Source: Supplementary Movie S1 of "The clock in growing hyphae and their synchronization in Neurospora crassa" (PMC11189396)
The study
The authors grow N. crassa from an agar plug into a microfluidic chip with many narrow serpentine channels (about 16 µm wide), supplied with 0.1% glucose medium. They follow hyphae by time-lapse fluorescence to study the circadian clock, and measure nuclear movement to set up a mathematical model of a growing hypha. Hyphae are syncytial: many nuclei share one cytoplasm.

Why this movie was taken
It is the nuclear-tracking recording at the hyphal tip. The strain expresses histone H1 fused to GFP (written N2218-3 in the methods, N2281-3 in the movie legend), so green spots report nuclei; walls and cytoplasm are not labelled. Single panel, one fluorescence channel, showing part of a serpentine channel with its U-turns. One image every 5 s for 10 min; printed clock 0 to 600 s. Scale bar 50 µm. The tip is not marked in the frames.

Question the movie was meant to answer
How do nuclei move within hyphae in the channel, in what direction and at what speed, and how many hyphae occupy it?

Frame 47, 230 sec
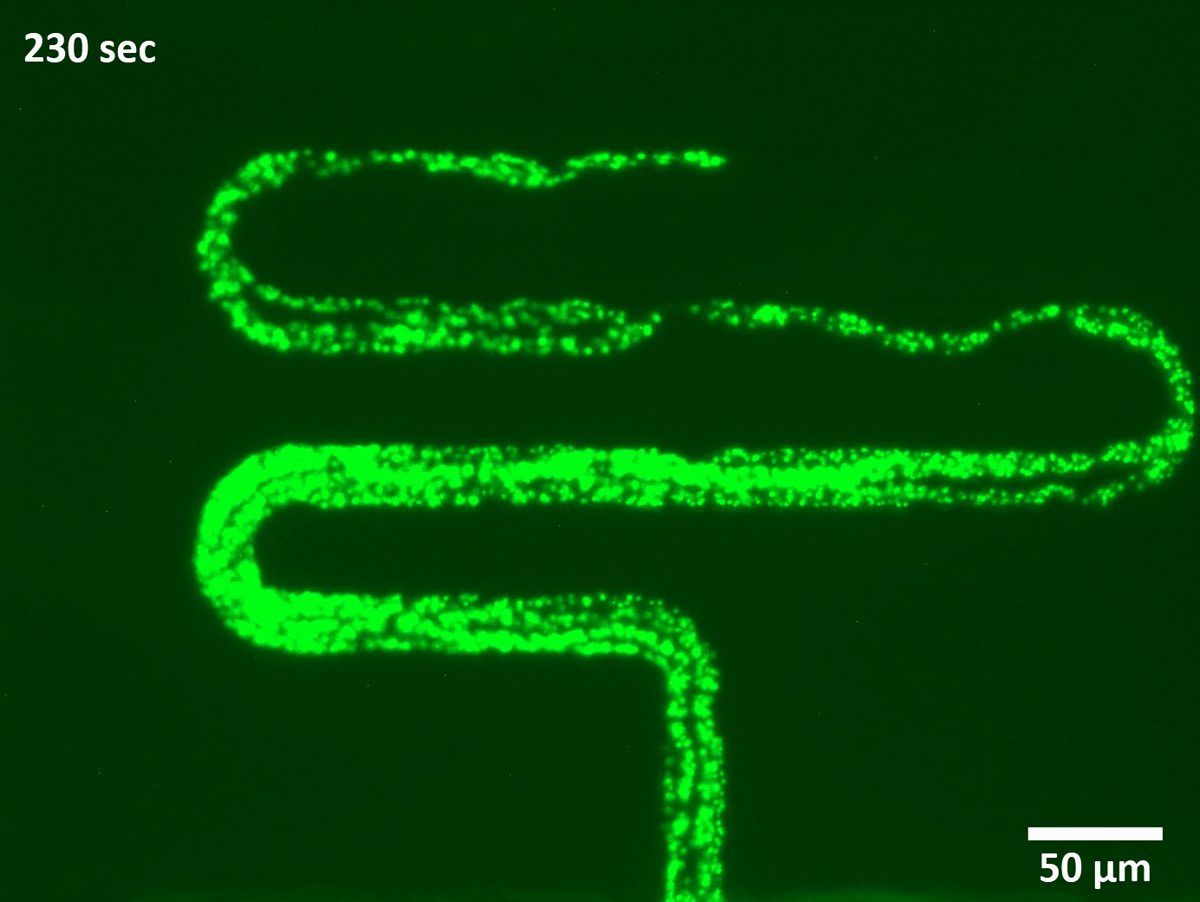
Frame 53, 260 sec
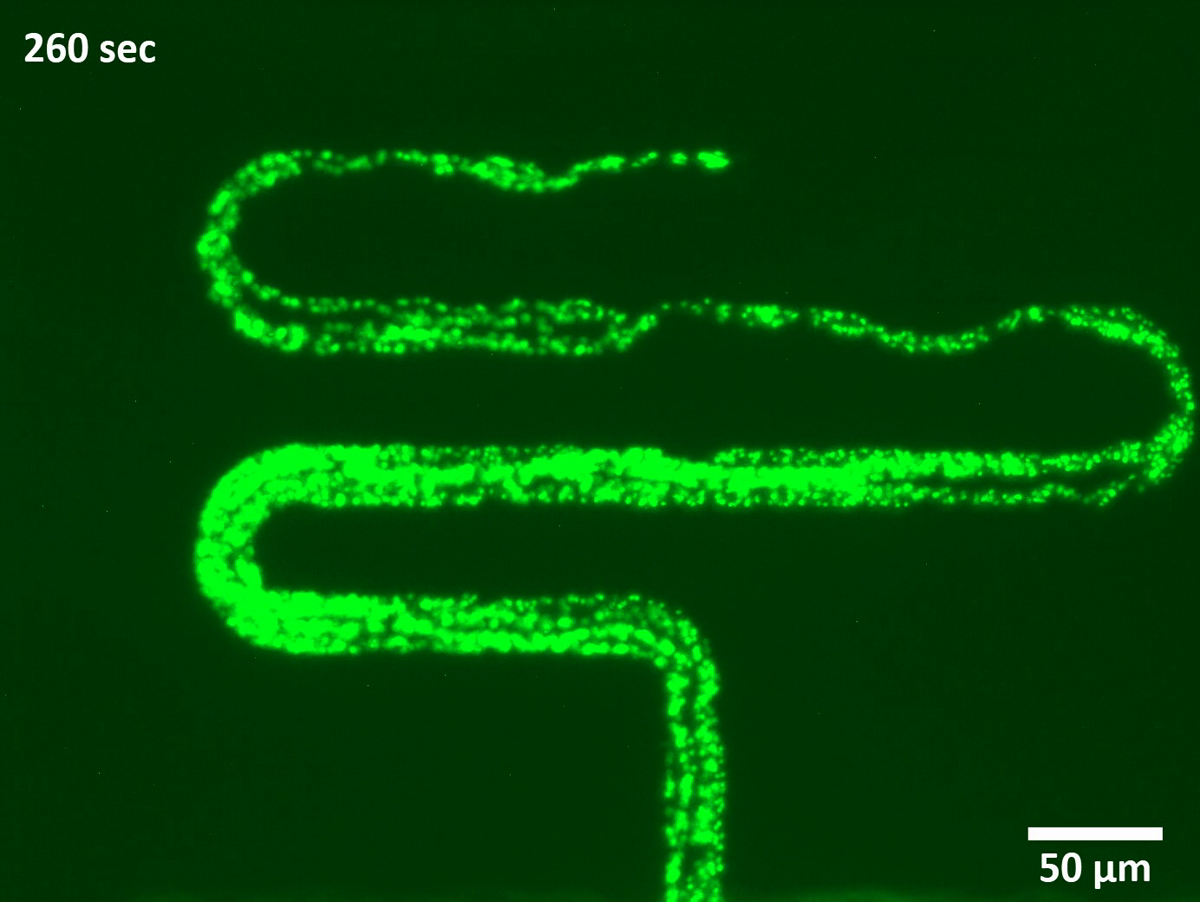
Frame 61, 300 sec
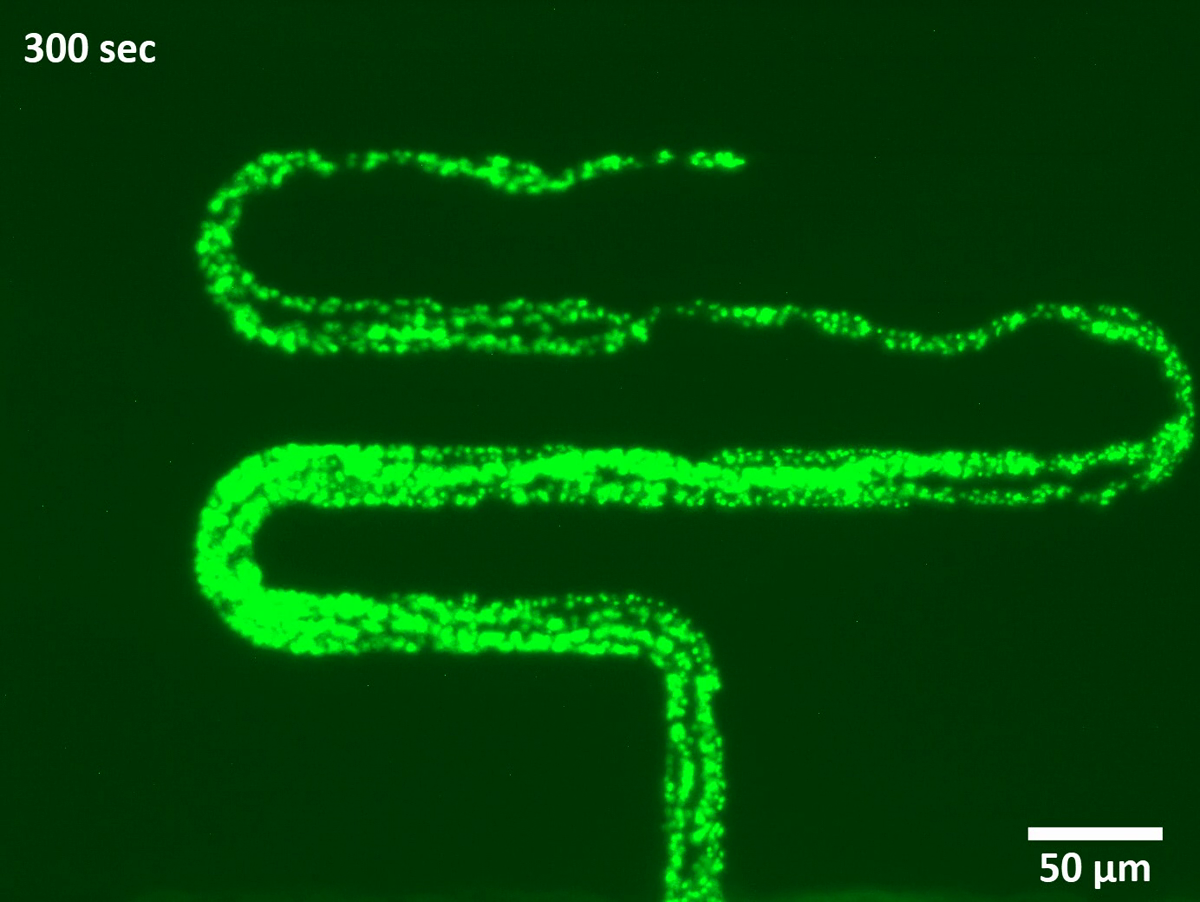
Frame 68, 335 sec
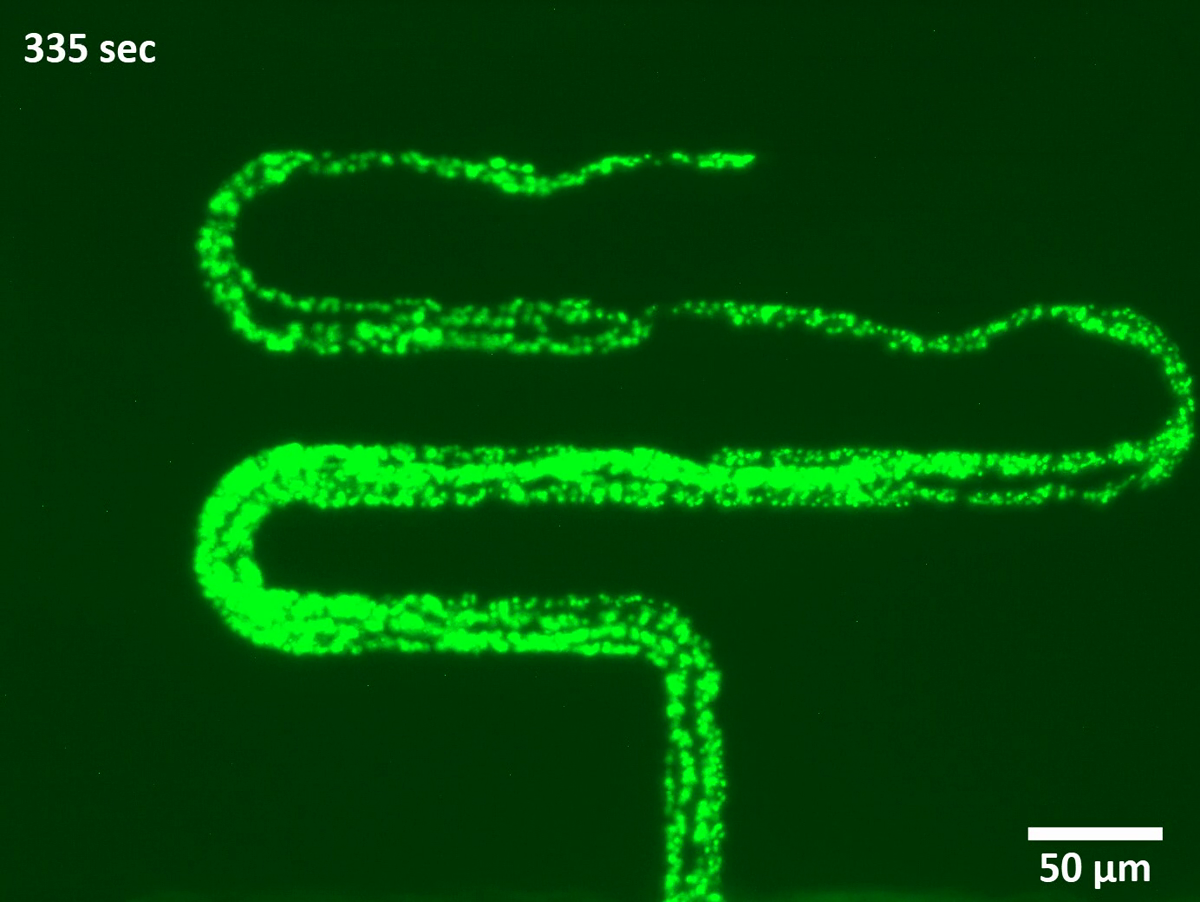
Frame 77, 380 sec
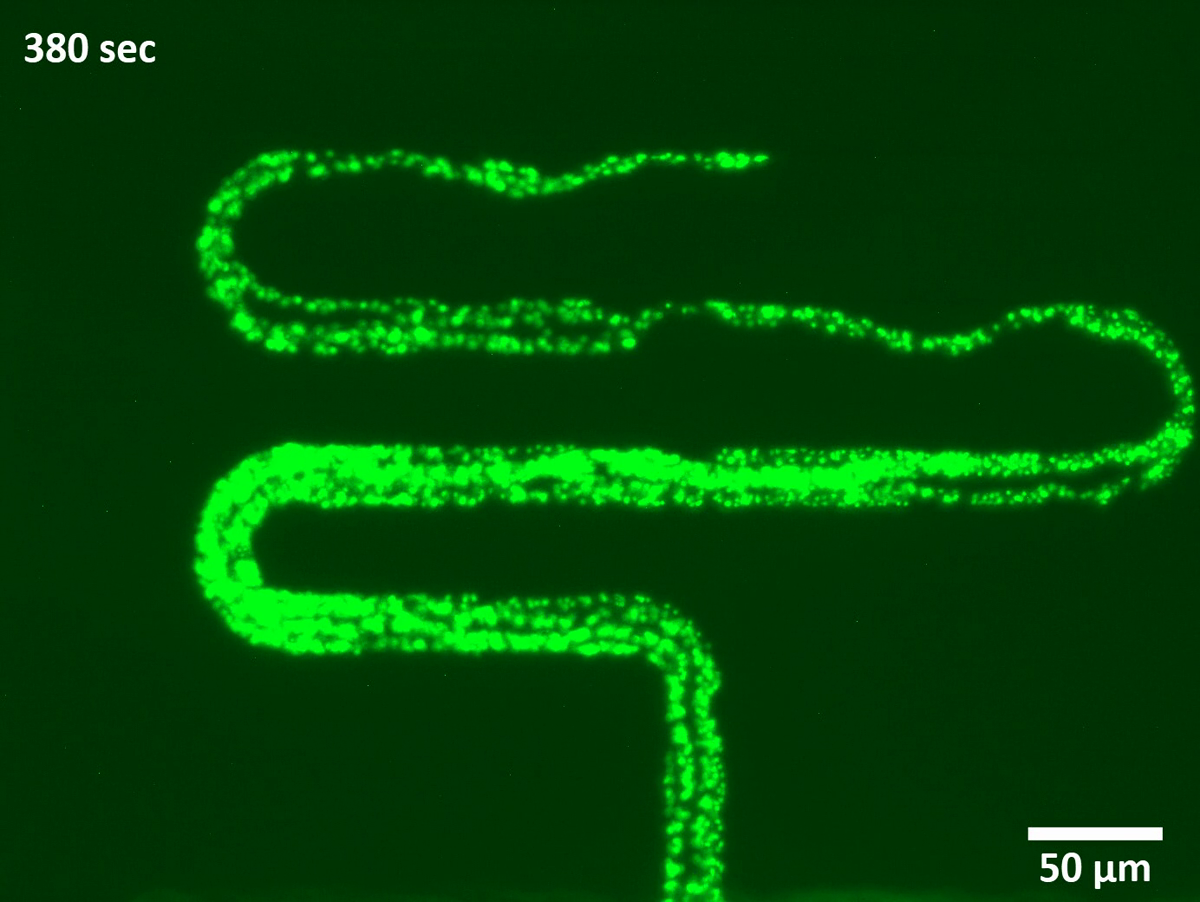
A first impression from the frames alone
The leading hypha bows across the channel while a nuclear spur forms on the side it leaves, as if a young branch pushed its parent off the wall. Frames: a small kink is already present at 0 s. From about 200 s this stretch moves sideways by about 9 µm, while its position along the channel stays nearly fixed and nuclei keep passing through it. Nuclei repeatedly part around a nucleus-poor space here. A corner of nuclei stays near the side being left (about 460-485 s), then becomes a short spur (580-600 s). Knowledge: Neurospora forms lateral branches behind the tip, and turgor-driven outgrowths push against obstacles. Inference: a branch emerging against the channel wall could drive its parent hypha sideways. The nuclear parting would then mark nuclei entering the branch base before the branch is recognisable. Axial buckling at the existing kink is the main alternative. A branch displacing its parent in confinement is not addressed by the background.

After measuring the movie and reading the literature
Fungal hypha bows away from a likely side-branch
In one event, just behind the tip of a confined fungal hypha, nuclei left the forward stream for a small backward-pointing pocket, probably a young side-branch, and the hypha then swung sideways across the channel away from it; whether the pocket pushed it is untested.

What cannot be tested comes first: walls and growing apices are unlabelled, so neither the branch itself nor its push on the parent is seen directly. Everything below is one event in one hypha.

A Neurospora hypha is a tube through which nuclei are carried towards the tip. Here the leading hypha hugs one wall of a 16 µm channel, with a slight kink about 50 µm behind its foremost nuclei. From about 215 s (small movement from 150-200 s) to about 510 s that stretch swings across the channel by 9-10 µm, while the tip keeps advancing. The swing is real: drift is at most 0.5 px, and two of two older bends of the same hypha shift less than 2 µm without trend. It starts at the kink, spreads both ways, and stops about where the opposite wall should be (wall inferred from channel pitch).

The first reader suspected a branch, and nuclear movement supports that. At the kink nuclei divide into two files. One runs forwards in all six time bins. In the other, on the side being left, nuclei run backwards at up to 2.7 µm/min or stall. Independent spot linking finds 10 of 13 tracks backward there after 100 s, against 1 of 16 in the forward file. The reversed file lengthens towards the rear, and its end turns out as a spur from about 480 s. A lateral branch with its mouth on the distal side of the kink, growing backwards between parent and wall, is the simplest reading.

That it pushes the parent is weaker. Side and starting place fit. But between 300 and 500 s nuclei in the pocket almost stand still while the bow keeps growing. The pocket's nuclei also leave the first wall by about 4.5 µm, so contact requires an unseen nucleus-free apex. The reversal leads the bow by only 50-120 s. Buckling lacks a blocked tip, but the kink existed from the start and the arc lengthens by 2.6 µm. Peeling of a wall-stuck hypha remains possible, given an abrupt late step near x=400.

The source paper uses this movie for pooled drift and hypha counts; the passages and figures opened do not report the event (the image of Fig. S8 was not opened). The nearest paper lists backward collision-induced branching and buckling in confined Neurospora. What is left as new is a parent, not blocked, bowing away from its own likely branch. A wall dye with transmitted light over 30 min would decide it.

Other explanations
1) Axial buckling at the kink, branch a bystander (about 25%). For: kink present at 0 s; lower-edge arc grows from 121.3 to 123.9 µm; tip slows late. Against: tip is free and advancing, x=640 does not move, and buckling does not explain the reversed file.
2) Peeling of a wall-stuck curved hypha, or one-sided wall remodelling (about 20%). For: x=400 drops abruptly near 390-400 s; the moving front travels outwards; the upper edge leaves the wall. Not excluded, and could act together with a branch.
3) Eddy, stalled nuclei or vacuole in the bend, no branch (about 15-20%, as an alternative to the branch identity). For: nucleus-poor centre, standstill at 300-500 s. Against: file lengthens proximally and ends in an outward spur.
4) Second hypha alongside (<5%): no file enters from behind.
5) Drift, medium flow or splicing (<3%): checks.

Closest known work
Nearest: PMC12109565 (opened, passages): lists N. crassa collision-induced branching as "strong, backwards", mentions buckling after corner blockage, and backward cytoplasm reallocation. Same: backward branching, buckling and backward cytoplasm movement as such. Left as new: one case in which an unblocked parent bows away from its own likely branch, with nuclear reversal at that site.
PMC6613077 (opened, passages): N. crassa branching and turgor-driven wall bulging in PDMS; no displaced parent in the passages read.
PMC4632079 (opened, passages): N. crassa branches strongly in 12.5-20 µm channels; no mechanics.
PMC6775453 (opened, passages): oomycete nuclei move against flow and into branches; other organism, no bowing.
PMC7481688 (opened, passages): confined growth and branching; no bowing in the passages read.
PMC11563782 (abstract only): bending stiffness of hyphae.

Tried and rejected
Drift and splicing excluded. A first control on run 2 used the wrong rows and is discarded; redone in a check. Whole-strand block correlation read 0 px/5 s in the upper file in most bins, and +1 in one early window; it resolves only whole pixels per 5 s, so slower reversal was measured by structure tensor and spot linking. The lower file serves as forward control for both. Structure-tensor windows are mixed: over x=480-545 the upper file is +0.027, -0.031, -0.009, +0.002, -0.027 µm/s. Double-peak detection of the pocket front was noisy and is not used. Fluorescence at the site rises from 210k to 314k, then falls to 284k; confounded by nuclear traffic and not relied on. A causal reading in which waviness in general comes from branches was dropped: 1 event cannot carry it.

